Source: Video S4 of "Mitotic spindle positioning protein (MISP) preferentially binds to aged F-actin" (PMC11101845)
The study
The authors use purified proteins and TIRF microscopy, which images only a thin layer next to the coverslip, to test how MISP (mitotic spindle positioning protein), an actin-crosslinking protein of microvillar rootlets, binds and organises actin filaments.

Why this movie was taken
It belongs to the assays of filament organisation. There are no cells. Rabbit skeletal muscle actin, partly rhodamine-labelled, polymerises from monomers (500 nM) in an uncoated flow channel, so filaments are not tethered. Three panels: left, actin alone (control); middle and right, actin plus human EGFP-MISP (50 nM in the methods). Only the actin channel is shown, in inverted contrast (actin dark); EGFP-MISP is present but not displayed. Magenta letters are the authors' annotations. The printed clock runs from 00:00 to 18:20 min:sec; about 10 s between distinct frames, estimated from the frame count. Scale bar 4 µm.

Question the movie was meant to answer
How do the actin structures in the field change over time with and without MISP, and how are filaments arranged and oriented within them?

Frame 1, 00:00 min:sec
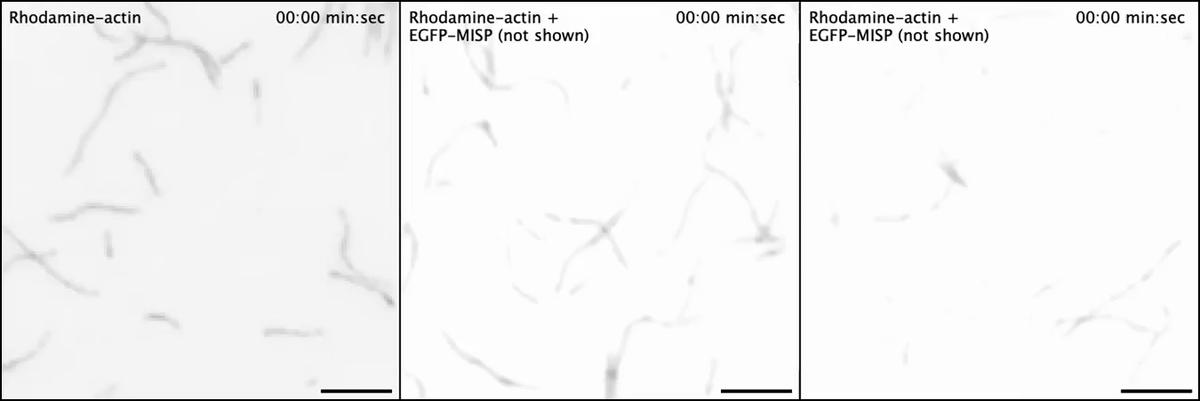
Purified actin is assembling here without cells, so anything that organises the filaments must come from actin itself or from MISP. ATP-actin monomers nucleate slowly, then add mainly at the fast-growing barbed end. From known rate constants, 500 nM actin should elongate by somewhat under 1 µm per minute. Because nothing tethers the filaments, they can diffuse, rotate and meet. MISP, a crosslinker of microvillar rootlets, could hold such encounters together and align filaments side by side. The experiment asks whether it does so, and whether the bundled filaments share one polarity or run in opposite directions; rhodamine alone does not mark polarity, so growth direction will have to reveal it.

Polymerisation has already begun by clock zero, since all three fields contain filaments, some several micrometres long. Actin alone forms mostly separate, flexible filaments, with some crossings and a darker cluster. With MISP, filaments are also mostly thin, but several converge at junctions, including one with about four arms and a dense centre; the other MISP field is sparser, with one short, dense patch. These may be early crosslinks, but chance overlap would look similar and the control has crossings too. Broken, faint stretches are probably segments rising out of the thin TIRF layer, not severed filaments.

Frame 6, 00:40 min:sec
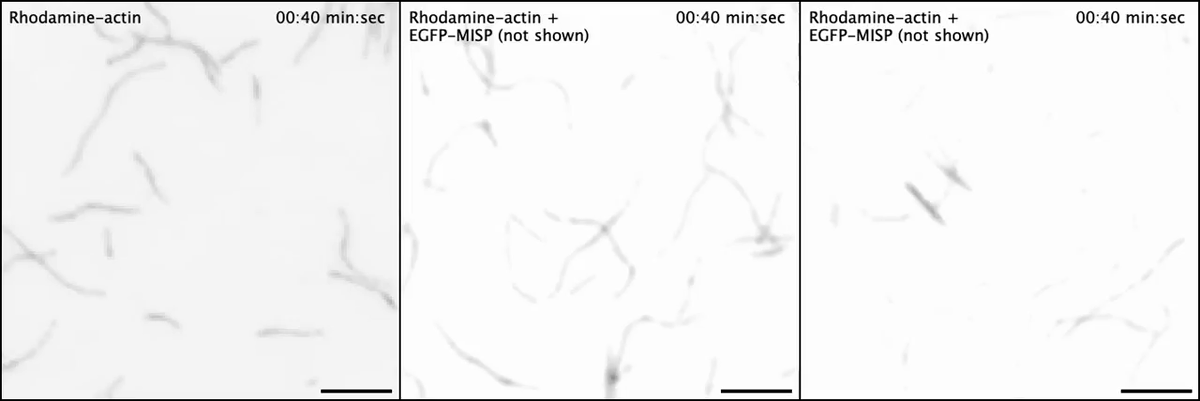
MISP-containing actin gains a ready-made bundle here. Between 00:30 and 00:40, a straight, dense rod about 3 µm long appears beside the existing dense patch and almost parallel to it. At this actin concentration, elongation could add only about 0.1 µm in 10 s, so the rod probably assembled in solution and diffused into the TIRF layer. Its strong rhodamine signal and straightness suggest several filaments held side by side, as expected if MISP crosslinks them, although EGFP-MISP is not shown. A faint filament leading from the patch meets the rod, so crosslinking may have captured it, but chance landing remains possible. Its polarity is still unknown.

Elongation elsewhere is slow: some control filaments lengthen by a fraction of a micrometre. An arm of the multi-armed MISP junction gains a curved stretch of about 2 µm between 00:10 and 00:20, again too fast for growth, so a free filament end probably settled into the TIRF layer or a filament landed there. That junction persists while its arms remain splayed, which fits a stable contact better than a brief crossing, but control crossings persist too.

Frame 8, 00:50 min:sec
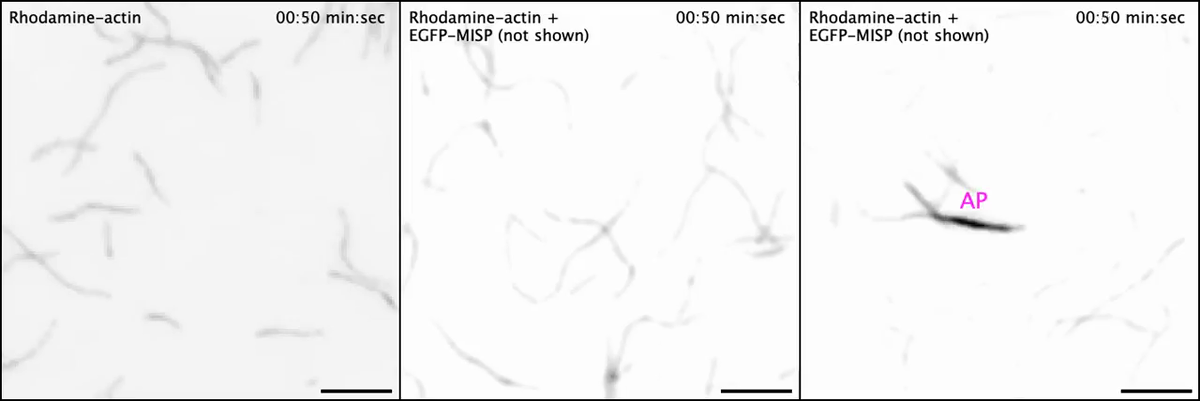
MISP-containing actin gains a second, denser bundle, which joins the rod that arrived 10 s earlier. The newcomer is about 5 µm long, far more than elongation could add in 10 s, so it too probably formed in solution and diffused into the TIRF layer. Its much stronger rhodamine signal suggests more filaments packed side by side, though being closer to the coverslip would also brighten it. It meets the rod's lower end at an angle, and a thin filament now runs into the same junction from the other side. MISP probably holds these contacts.

The authors mark the bundle "AP", presumably antiparallel, meaning filaments of opposite polarity lie together. This frame cannot show that; opposite growth or sliding would have to.

Actin alone also receives a filament, a few micrometres long, which lands across the end of a longer one. It simply crosses it, so landing by itself does not make a dense bundle.

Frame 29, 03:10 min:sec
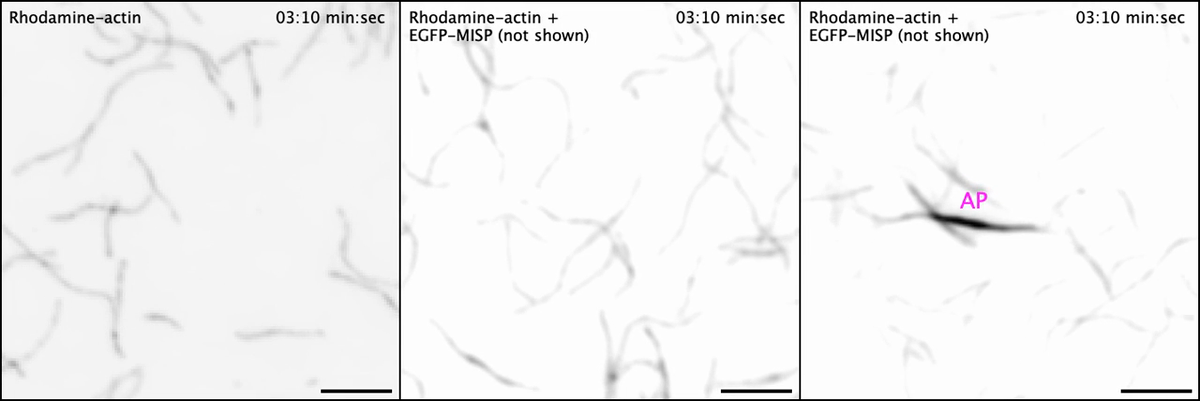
The MISP bundles are now growing as well as being held together. The right tip of the "AP" bundle lengthens steadily by about 1.5 µm, roughly 0.6 µm per minute, which fits barbed-end elongation and is far slower than the earlier arrivals from solution. The new stretch tapers and is fainter than the core, so probably only a few of its filaments point their barbed ends that way.

The earlier rod grows a spur through the junction and out beneath the bundle, continuing its own line, at a similar speed. Its far end barely moves, suggesting that its filaments share one polarity. For the AP bundle, the thin filament leaving the opposite end becomes denser, which would fit antiparallel growth, but it was already present, so that remains unproven.

Other MISP filaments gather into a more connected mesh with thickened stretches, some by landing. Actin alone also lengthens and gains crossings, but forms no comparably dense rod.

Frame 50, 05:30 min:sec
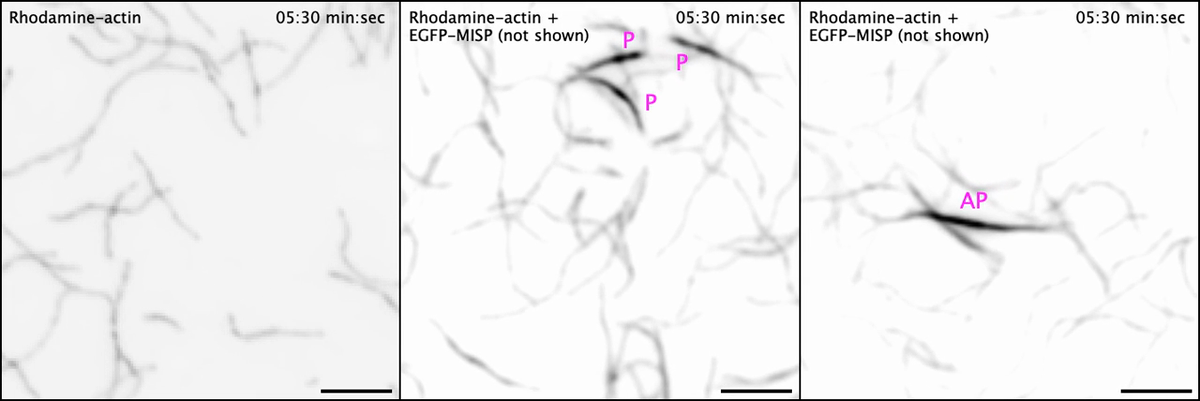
MISP-containing actin now gains bundles the authors mark "P", for parallel. One is about 4 µm long when it emerges between 03:10 and 03:40, too fast for elongation, so it probably landed preassembled and settled into the TIRF layer. Its dense end then stays put while faint filaments at the other end lengthen by roughly 0.5–1 µm, a first hint of one-sided growth.

A thickened, arched filament beside it becomes denser and bends downward, and by 04:20 a second bundle has joined it. Their thin ends converge while their dense ends splay apart, probably because MISP holds the contact. The lower free tip advances about 2 µm in 70 s, three times the rate of elongation, and the upper one about 1 µm. Speeds this high suggest that the dense ends are mostly settling into the TIRF layer, so they do not show where barbed ends lie. The denser part at the shared end also spreads outward, by about half a micrometre.

The AP bundle's right tip and the rod's spur keep growing. At the AP bundle's opposite end, denser signal creeps 0.5–1 µm outward along the existing filament, which could be antiparallel growth or recruitment. Actin alone elongates at about 0.5 µm per minute without dense bundles, so MISP's visible effect is on organisation.

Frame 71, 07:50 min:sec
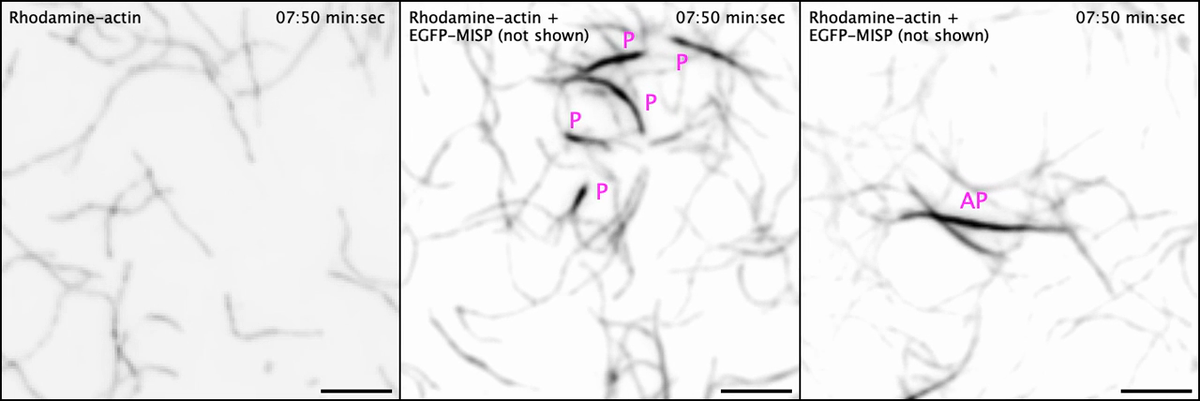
MISP-containing actin now compacts into bundles in place. Two weak filament groups gradually become dense rods about 1–2 µm long, which the authors mark "P". Their positions barely change, so filaments already nearby are probably being zipped together by MISP, although settling deeper into the TIRF layer could add brightness. Each keeps one dense, blunt end and thins at the other, suggesting filament ends gathered on one side.

The arched bundle and its partner show one-sided growth. Their dense free tips stop, while thin filaments extend about 1.4 µm past the shared end at 0.5–0.6 µm per minute, the rate of actin alone. That places barbed ends at the thin end and pointed ends at the dense tips. The first "P" bundle follows the same pattern: its tail lengthens about 1 µm while its dense end stays put.

The AP bundle's left end becomes denser over roughly 1 µm along an existing filament, also at about 0.5 µm per minute. This is what barbed ends pointing that way would produce, opposite to those growing earlier at the right tip, but recruitment remains possible. Below it, a long filament or bundle lands by 07:00. Control tips add about 1–1.5 µm without dense rods, so elongation alone does not produce this packing.

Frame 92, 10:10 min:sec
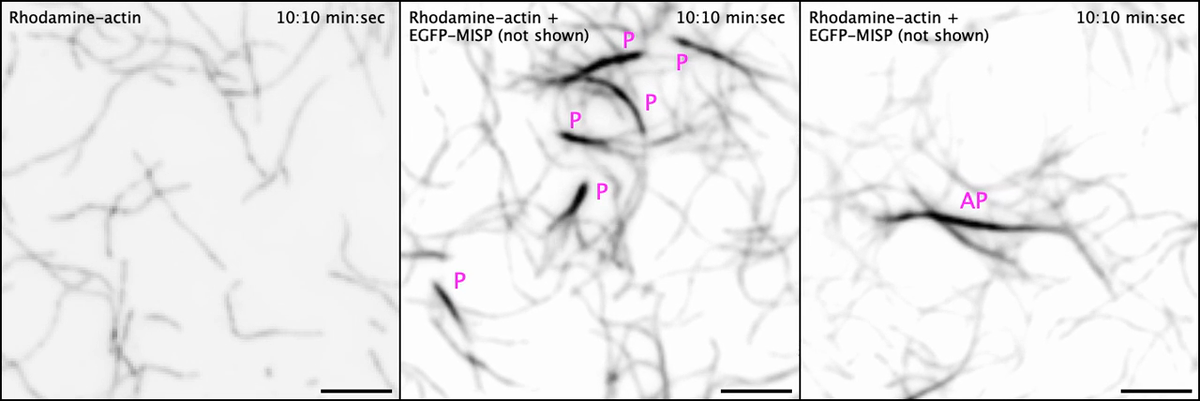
MISP bundles show their polarity more clearly as one-sided growth continues. In the two compact "P" rods, the blunt end stays nearly put while thin filaments fan out from the other, reaching about 2 µm farther below the lower rod in 140 s. That is somewhat faster than the 0.5–0.6 µm per minute of actin alone, so barbed-end growth probably combines with filaments settling or joining. Barbed ends therefore probably point into the fan, with pointed ends gathered at the blunt end. The arched bundle and its partner keep fraying past their shared end while their free tips stay still. New growth splays, probably because it outruns MISP crosslinking. In related experiments, purified MISP prefers aged, ADP-rich actin (PMC13329885), which would favour the older, pointed-end side.

Another "P" bundle emerges progressively between 08:00 and 08:40, too fast for elongation, so it probably settled into the TIRF layer. Its end facing the mesh then lengthens while its blunt end moves little.

The AP bundle has no blunt end: its left end densifies over another 1 µm, at about 0.5 µm per minute, and frays while its right arm thickens, fitting opposed polarities, though recruitment could contribute. In actin alone, a filament lands by 09:20 and meets another in a V without bundling.

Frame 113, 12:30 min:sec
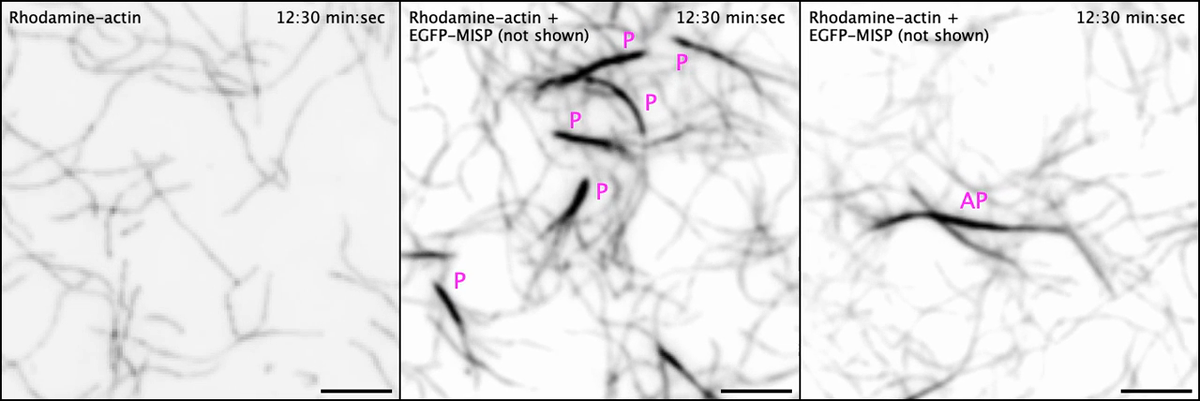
MISP's crosslinked zone now catches up with the growing filaments. In the two compact "P" rods, dense packing advances about 0.5–1 µm into the fan in 140 s, gradually and over ground where loose filaments already lay. In the lower rod that is about 0.2 µm per minute, less than half the elongation rate. This supports zippering behind elongating ends: MISP probably draws the splayed stretches together from the blunt side. Filament recruitment or settling into the TIRF layer could add density. The lower rod's blunt end holds still and the upper one's shifts outward only slightly, so barbed ends probably still point into the fan.

The arched bundle's partner follows the same rule, thickening past the shared end while its free tip stays nearly fixed. The AP bundle's left end densifies by a further 0.7 µm, compatible with opposed polarities but not proof.

Another dense MISP bundle enters near the field's lower edge from 11:40. Its tip advances about 2.5 µm by 12:30, far too fast for elongation, while its thin rear stays where it first appeared. It probably settles into the TIRF layer lengthwise, starting at the rear. Actin alone also gains filaments by 12:00, but they cross existing ones without zipping together.

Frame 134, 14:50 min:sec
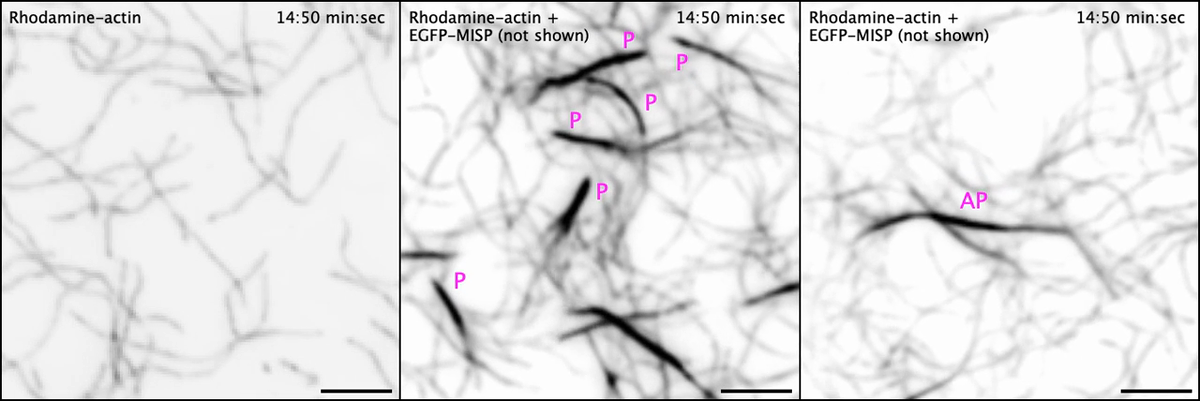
MISP-containing actin brings large bundles into view lengthwise. The dense bundle near the field's lower edge extends its blunt tip by nearly 5 µm along its own axis in 2 min, about four times faster than elongation. The back of its dense zone stays within about 0.1 µm, so the bundle does not slide as a rigid unit. A preassembled bundle is probably settling into the TIRF layer from back to front, although recruitment could thicken it. A second bundle behaves alike: its tapered tip advances about 2 µm from 12:50 to 14:20 in front of a stationary dense core and then stalls.

The larger bundle's tip slows as it reaches thinner bundles, one of which arrived by 13:40 and another by 14:50. Their contact forms a branched junction with a bent tip, consistent with MISP catching bundles that touch, though simple overlap is possible.

The lower compact "P" rod continues zippering, adding roughly 0.6 µm of dense packing into its fan while its blunt end stays put. The AP bundle changes little, so its polarity gains no new support. Actin alone lengthens and rearranges without forming dense bundles.

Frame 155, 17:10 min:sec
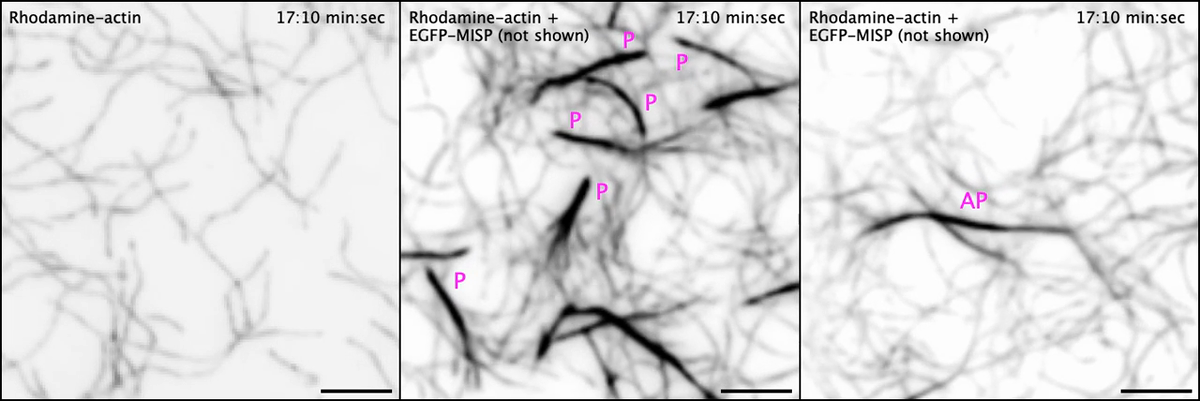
MISP-containing actin now links existing bundles into larger assemblies. By 15:00 a dense, blunt end appears about 2–3 µm beyond the lower junction and joins two arms that previously ended separately, closing a triangle. That is too fast for elongation, so a bundle probably landed or settled into place. The joined arms hold their positions through 17:10, which supports MISP crosslinking over chance overlap. Another thick bundle appears by 15:00 across the tail of the first "P" bundle, and its blunt end then extends by about 1.5 µm.

The lower compact "P" rod keeps zippering: its blunt end stays fixed while dense packing extends roughly 0.7 µm into the fan and divides into prongs, as though MISP is gathering separate groups of filaments.

The "P" bundle to its left moves its blunt end outward about 0.7 µm between 16:10 and 16:40, faster than elongation. The shift starts as both MISP fields brighten at once by about a tenth, so a change in focus or illumination may contribute. Settling or drift of the bundle is likelier than backward pushing by growing barbed ends.

The AP bundle's core is nearly unchanged, giving no new polarity evidence. Actin alone still forms no dense bundles.

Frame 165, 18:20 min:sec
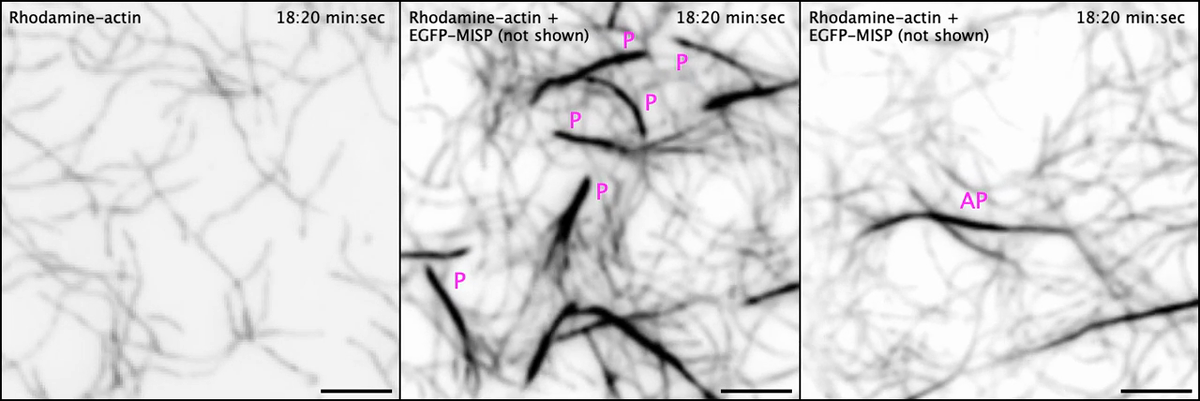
MISP-containing actin is still gaining large preassembled bundles as the movie ends. Below the AP bundle, a dense segment about 7 µm long appears by 17:20. Ten seconds later it continues out of the field, then holds its position. Elongation would add only about 0.1 µm in that time, so a bundle built in solution probably settled into the TIRF layer part by part. It tapers at its visible end, while the other end is out of view, so its polarity remains unknown.

In the bundle triangle, the dense arm extends about 1.3 µm past its corner between 18:00 and 18:20, again too fast for polymerisation. The corner itself stays in place, so the crosslinked contact probably holds while more of the bundle beyond it settles into the TIRF layer.

The lower compact "P" rod keeps its loose fan behind a stationary blunt end, with only slight further packing, so it stays organised as a parallel bundle would. The AP core barely changes, so its antiparallel polarity still rests on the earlier lengthening of one end and densification of the other: plausible, but not firmly shown. Actin alone remains a loose network, so MISP probably accounts for the bundling.

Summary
Rhodamine-actin polymerises from monomers, and untethered filaments diffuse, meet and, with MISP present, probably become crosslinked. At 00:00 all fields hold mostly thin, separate filaments. Actin alone elongates at about 0.5–0.6 µm per minute and becomes a loose, crossing network by 18:20, without comparably dense bundles.

MISP-containing actin builds bundles in two ways. Some appear or extend too fast for polymerisation (00:40–00:50, 03:10–03:40, 08:00–08:40, 11:40–14:50, 17:20–17:30), so they probably formed in solution and settled into the TIRF layer, often progressively along their length. Others densify in place: by 07:50 two weak filament groups have become short rods. Filaments then fan out from one end of these rods while the blunt ends stay almost still. Dense packing follows into the fan, most clearly in the lower rod from 07:50 to 17:10, at 0.2–0.4 µm per minute, suggesting that MISP zips filaments together behind their growing barbed ends. From 14:40 bundles meet and form branched assemblies.

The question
The movie answers this partly. It clearly shows that actin becomes densely bundled with MISP but remains a loose network without it (compare panels at 07:50, 14:50 and 18:20), although only one control field is shown and MISP itself is not displayed. Parallel orientation is well supported in the two compact "P" rods and the arched pair, where one end stays put while the other extends (05:30–12:30). The first "P" bundle and the last one marked show the same asymmetry less cleanly. The "AP" bundle lengthens at its right tip at about 0.5 µm per minute by 03:10, and its opposite end densifies outward at a similar rate from 05:30 to about 10:10, slowing to a near stop by about 12:30. This fits antiparallel filaments, but the left front runs along an existing filament, so recruitment could explain it. The large bundles arriving late have no shown polarity, and the frames cannot give the proportion of each arrangement.

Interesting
1. Compact "P" rods keep sharp, blunt ends, so pointed ends may be held in register. The study's companion movies report MISP binding near pointed ends and capturing filaments by them, so MISP clusters could gather pointed ends. The shape is clear; the cause here is a guess. Showing EGFP-MISP at the blunt end, with capping protein marking barbed ends, would test it.

2. Dense packing lags behind the fanned tips (07:50–17:10). Purified MISP prefers aged, ADP-rich actin (PMC13329885), so crosslinking may wait for filaments to age, or binding may simply be slow. Fascin also zips filaments together as its binding spreads along them (PMC9479110). I am fairly confident of the lag, not its cause. Varying MISP dose and comparing ADP-actin with ADP-BeFx-actin would separate these.

3. A bundle's tip advances nearly 5 µm along its axis between 12:50 and 14:50, without any added motor, while the back of its dense zone stays still. Settling onto the coverslip from back to front explains this better than sliding; recruitment could add to it. Speckle labelling with combined epifluorescence and TIRF would distinguish them.

